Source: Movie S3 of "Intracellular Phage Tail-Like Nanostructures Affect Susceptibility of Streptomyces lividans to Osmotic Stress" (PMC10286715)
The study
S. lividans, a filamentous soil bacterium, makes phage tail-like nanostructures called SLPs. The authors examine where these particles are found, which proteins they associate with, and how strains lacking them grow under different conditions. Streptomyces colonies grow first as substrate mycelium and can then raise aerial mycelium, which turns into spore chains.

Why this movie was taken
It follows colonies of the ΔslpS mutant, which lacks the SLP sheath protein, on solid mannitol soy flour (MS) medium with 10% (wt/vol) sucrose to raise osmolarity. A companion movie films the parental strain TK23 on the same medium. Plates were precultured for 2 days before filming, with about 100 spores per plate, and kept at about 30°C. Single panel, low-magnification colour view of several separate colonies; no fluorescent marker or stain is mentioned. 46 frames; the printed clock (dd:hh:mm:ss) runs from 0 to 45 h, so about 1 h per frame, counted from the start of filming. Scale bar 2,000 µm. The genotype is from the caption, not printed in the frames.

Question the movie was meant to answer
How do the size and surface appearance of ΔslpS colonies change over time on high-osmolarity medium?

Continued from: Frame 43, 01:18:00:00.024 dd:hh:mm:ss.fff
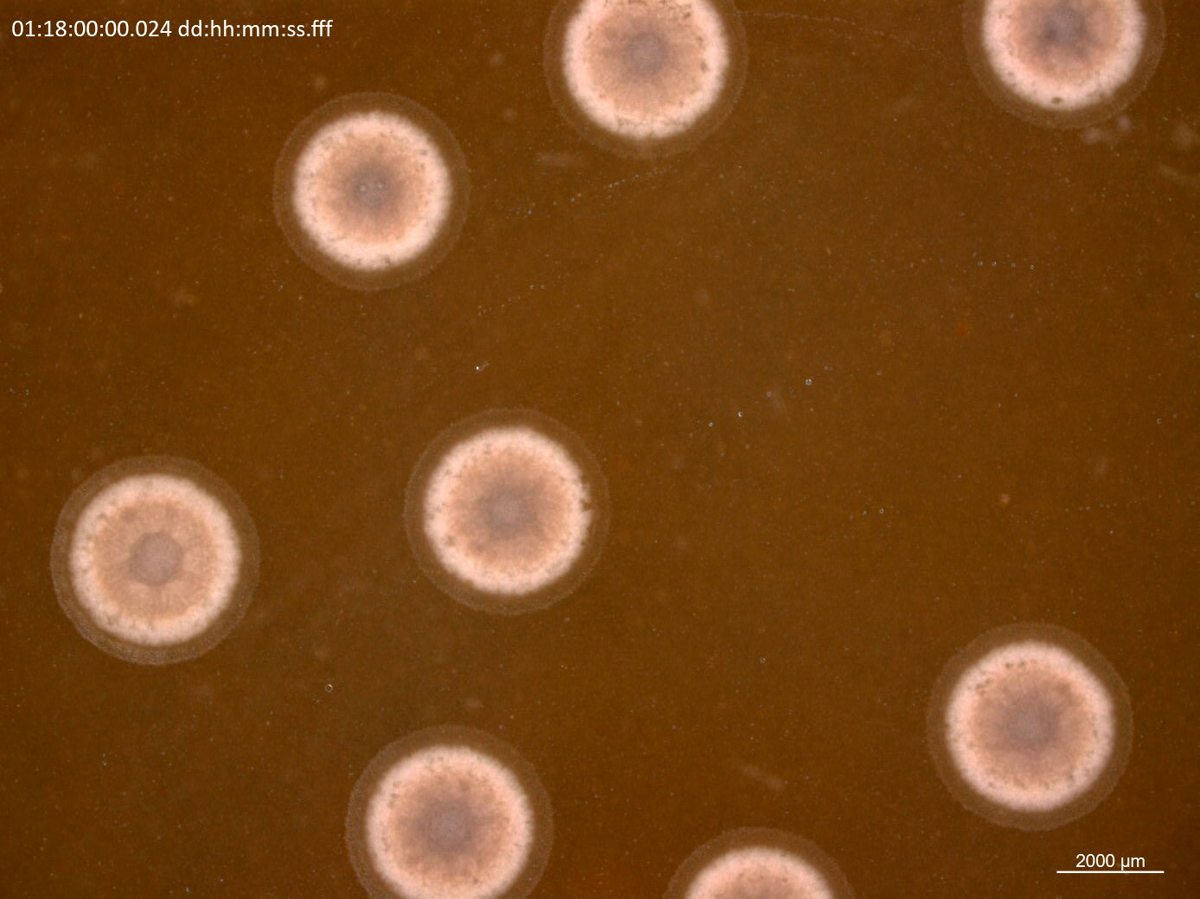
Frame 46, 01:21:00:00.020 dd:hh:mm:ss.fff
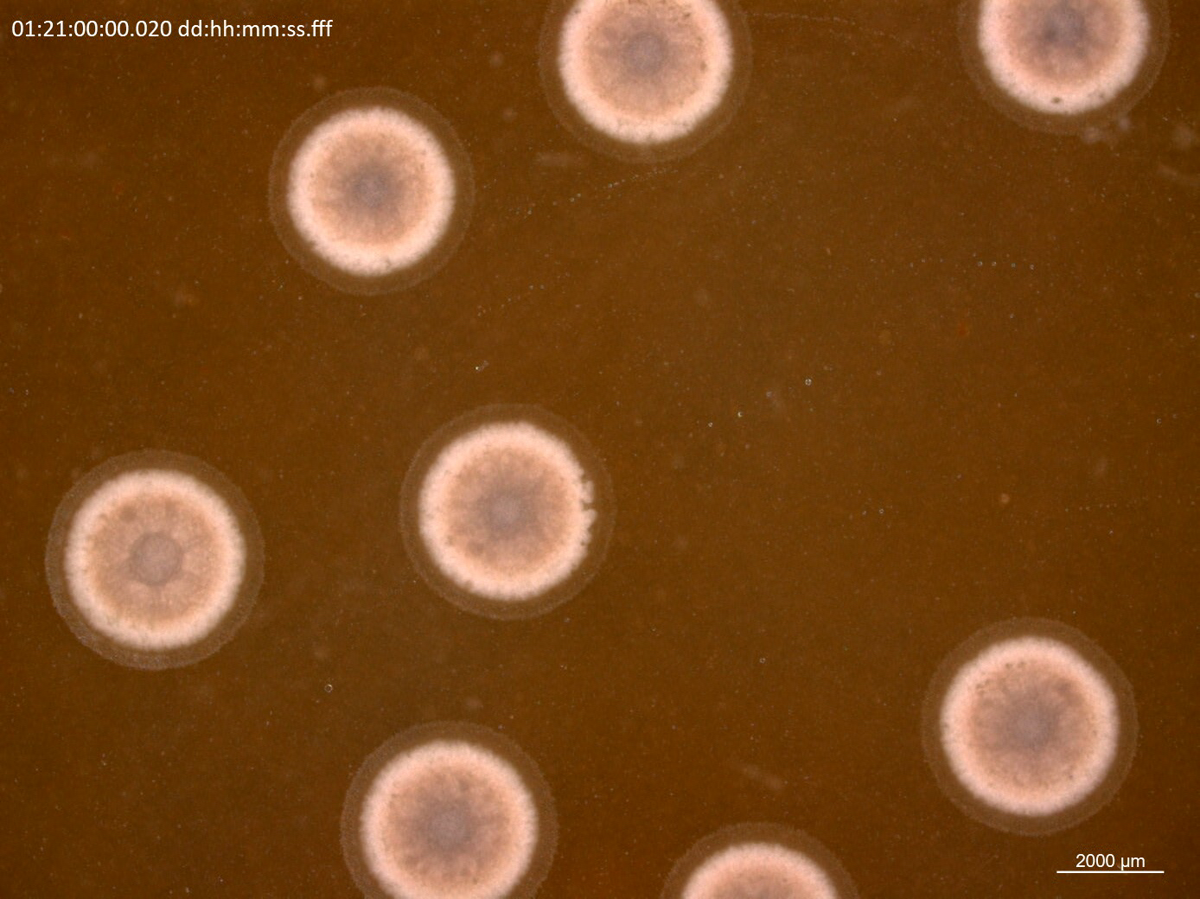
The ΔslpS colonies are still expanding when filming ends, with no sign of arrest on 10% sucrose. In most, the white zone widens from about 3.1 to 3.3 mm and the thin front from about 3.8 to 4.0 mm, again near 30 µm per hour at each edge, so substrate spread and surface whitening stay coupled. Neighbouring fronts have not met.

Most remaining pits fill in, leaving smoother rims, but one side of the central colony stays notched, with separated tufts and dark gaps. Aerial growth there probably remains delayed by local conditions, since the thin front passes that side normally.

Small brown patches become more distinct within the tan zone of some colonies, perhaps uneven maturation, wetness or mycelial breakdown. The smallest colony's paired bright points are gone, as expected if a droplet dried or was absorbed.

The mutant thus keeps growing and probably forms aerial mycelium; sporulation remains unresolved, and any defect must be judged against TK23.

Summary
ΔslpS colonies grow as radial mycelia: a thin front, probably substrate hyphae, spreads over the agar, and older growth behind it thickens, whitens and then turns tan. From 0 to 45 h the front expands from about 1.3 to 4.0 mm across, near 30 µm per hour at the edge throughout, with no arrest. Until about 18 h the front is a broken circle of specks; by 24 h it is a continuous band. An eighth colony enters at the field edge within the first hours.

The oldest mycelium develops a tan centre by 12 h. The white zone, probably aerial hyphae, reaches about 1.9 mm at 24 h. It then slows slightly, to about 2.2 mm at 30 h, while the front continues. From about 25–27 h scattered tufts arise ahead of it, and by 36 h they merge into a ring, bringing it to about 2.75 mm. By 42 h most gaps have filled, and by 45 h the zone is about 3.3 mm wide, with tan growth spread across most of the interior. Development is therefore mainly age-ordered from centre to edge, with a brief, patchy delay in whitening.

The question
On 10% sucrose, ΔslpS colonies roughly triple in diameter and change from pale discs with thin surrounds (0 h) to tan-centred discs (12 h). They then show a white zone and translucent front (24 h), a pitted, tufted rim (36 h), and a mostly smooth white rim around a broad tan interior (45 h). One side of the central colony is notched from about 39 h to the end.

The movie answers the descriptive question clearly for size and visible surface. It answers only partly for differentiation, because aerial hyphae and spores are not resolved. In the TK23 companion movie, well-separated colonies also spread near 30 µm per hour, and one that starts at a similar size ends near 4 mm, so front speed shows no obvious defect in the mutant. The timing of surface change does differ: many TK23 colonies have a continuous front from the start and scattered tufts by about 12–16 h, roughly 12 h earlier than here, and some keep a ring of pits to the end. TK23 colonies vary more in starting size and are more crowded, and there is one plate per strain, so this cannot be assigned to the lost sheath protein without replicates and a complemented mutant.

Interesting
1. From 18 h on, whitening trails the front by about 11–14 h, longest near 30 h and shortest at 36 h after tufts fill the belt. This could reflect an age or density threshold briefly delayed by wetness or nutrients. I am fairly sure of the pattern, not the cause. Test: film aerial-defective (*bld*) mutants and vary humidity and sucrose.

2. The colony with a dark ring about 0.85 mm across at 12 h later has the sharpest core boundary, fixed at about 1 mm from 24 h to the end, just outside the ring's former position. An early pause may leave a lasting zone of different mycelium. A late-starting TK23 colony forms a similar ring, so the feature does not need the mutation. Confidence in the cause is low. Test: section such colonies, or use viability stains and electron microscopy across the boundary.

3. Two bright points sit at the smallest colony's centre from about 18 h, stay 0.3 mm apart while widening, fade after about 38 h and are gone by 45 h. Their constant spacing favours two small droplets or tufts over two reflections from one droplet; confidence is low to moderate. Test: move the lamp, then sample any fluid for metabolites.

